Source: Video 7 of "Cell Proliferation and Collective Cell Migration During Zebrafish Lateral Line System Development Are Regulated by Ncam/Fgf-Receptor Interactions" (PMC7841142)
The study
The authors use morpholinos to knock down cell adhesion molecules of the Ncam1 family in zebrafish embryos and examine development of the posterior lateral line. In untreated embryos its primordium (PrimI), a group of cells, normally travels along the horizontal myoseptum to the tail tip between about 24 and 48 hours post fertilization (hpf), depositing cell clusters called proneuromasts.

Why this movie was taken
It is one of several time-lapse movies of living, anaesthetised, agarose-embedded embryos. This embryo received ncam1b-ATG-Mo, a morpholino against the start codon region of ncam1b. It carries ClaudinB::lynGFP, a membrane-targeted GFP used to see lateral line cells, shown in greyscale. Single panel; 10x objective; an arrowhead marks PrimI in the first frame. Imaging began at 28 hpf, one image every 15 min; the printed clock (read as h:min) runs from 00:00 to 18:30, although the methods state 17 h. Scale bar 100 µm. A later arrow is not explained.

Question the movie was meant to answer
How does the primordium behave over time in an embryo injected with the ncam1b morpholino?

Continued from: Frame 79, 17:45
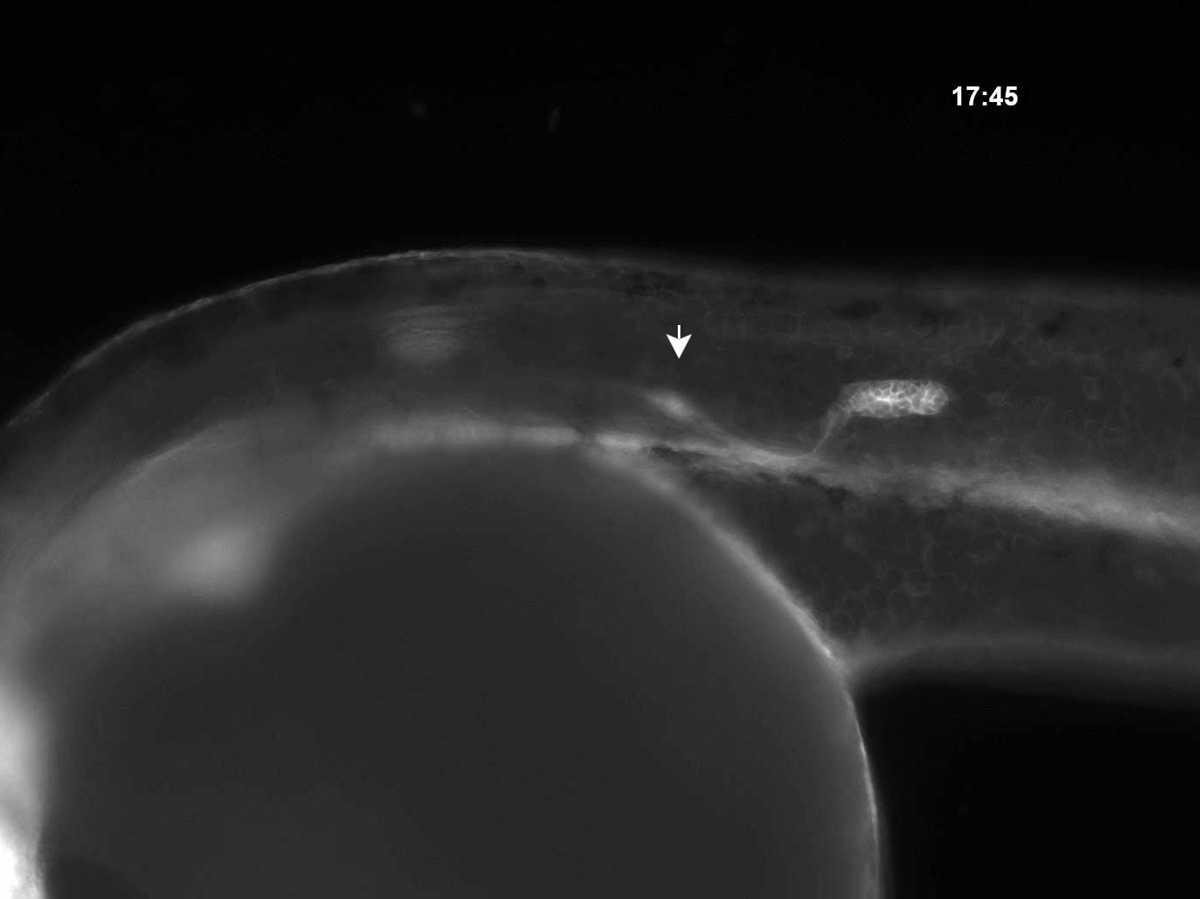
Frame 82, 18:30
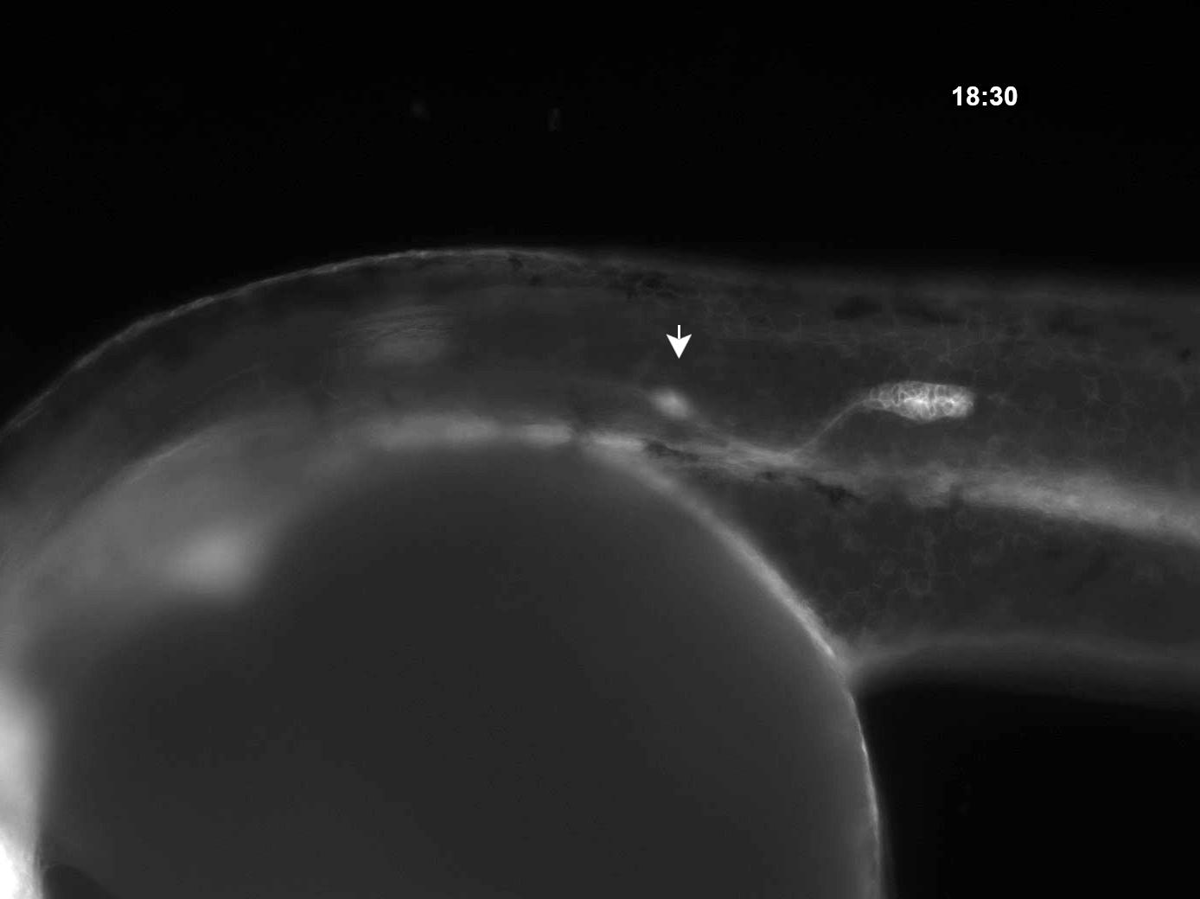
The primordium keeps its corrected course parallel to the trunk axis, but slows again while its first proneuromast finally seems to settle. The front gains roughly 20 µm, most of it by 18:00, and goes from pointed at 18:00 to blunt at the end, so leading-cell motility remains intermittent even on the probable myoseptal path. The rear keeps pace, and the body stays tightly joined. By 18:00 it shows two bright lynGFP foci about 25 µm apart with cells fanning around each, probably two rosettes, which suggests that the machinery for building proneuromasts still works.

The trailing chain straightens obliquely from the duct to the body, cutting the corner of the old detour. This suggests it is under tension, yet it pulls the marked cluster no further: the cluster stays put for 45 minutes and looks rounder. It has probably lost motility and gripped its surroundings, making deposition much later than the 10:45 label implied, though it is now too blurred to show its cell arrangement.

At about 46.5 hpf the primordium is still in the anterior trunk. Motility, cohesion and deposition therefore survive, while sustained, directed migration is severely delayed; one embryo cannot tie this specifically to Ncam1b.

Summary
The posterior lateral line primordium is a cohesive migrating collective. From other work, its leading cells follow Cxcl12a, while its trailing cells form rosettes, slow and settle as proneuromasts. Here, lynGFP-outlined cells moved as one connected group, but in fits and starts. From 00:00 to 03:00 the front crept ahead of a nearly static rear; around 04:00–04:15 it met and merged with a small separate group of cells that had lain ahead, and by 05:30 the rear had caught up. The group then slowed and compacted until about 08:15, before its fastest run (09:30–10:45, about 100 µm/h), when a rear cluster separated. That cluster did not settle: it followed on an unbroken cell chain while the leading cells veered ventrally to overlap the pronephric duct (11:45–13:00). They crept along it, climbed back dorsally after 15:00, and turned tailward by 17:45. Rosette-like foci then appeared in the body, and the cluster was stationary for the last 45 minutes. Allowing for the embryo's shift, the front's net displacement was roughly 640 µm in 18.5 h, about 35 µm/h, and it ended in the anterior trunk at about 46.5 hpf.

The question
In this embryo the primordium migrates slowly, intermittently and by a detour, yet remains cohesive and releases one cluster. The movie answers the descriptive question clearly: 00:00 and 18:30 show how little distance was covered, 05:30 and 11:00 show compact phases, 13:00 shows the ventral deviation, and 11:00 to 18:30 show the marked cluster moving along before stopping. In the study's companion movies, a control-morpholino embryo and a wild-type sibling keep a straight course at about 47 and 75 µm/h, and another ncam1b morphant also leaves the horizontal myoseptum. A late start alone cannot explain the repeated stalls: bursts reach or exceed normal speed, so the shortfall comes mainly from pauses and the detour. Whether Ncam1b loss is the cause is only partly answered: this movie shows one embryo with one morpholino, without rescue or mutant. Morpholino toxicity, general delay or mounting effects remain possible.

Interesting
1. The collective repeatedly stretched and compacted as front and rear moved out of phase. Unsteady leading-cell traction or poor force transmission could cause this. I am confident of the pattern, not the cause. Tracking single nuclei in controls and morphants, and transplanting wild-type cells into the morphant front, would test it.

2. The leading cells drifted to the pronephric duct, then recovered the trunk course. Patchy myoseptal Cxcl12a, or weakened reading of it, could let duct-derived ligand compete. The detour is clear in projection; contact and mechanism are speculative. Staining cxcl12a, cxcr4b and cxcr7b, 3D imaging, and removing pronephric Cxcl12a in morphants would test it.

3. The separated cluster advanced roughly 200 µm or more over several hours before stopping, against about 70 µm for the first cluster in the control-morpholino embryo, and its chain later straightened across the detour. Creeping after separation is therefore normal; its extent here is not. Settling may need anchorage or loss of motility as well as separation, with the chain transmitting tension. I am fairly confident of the movement, less so of towing. Laser-cutting the chain would help: recoil would indicate tension, and an early stop would indicate towing. Rosette markers would show maturity.

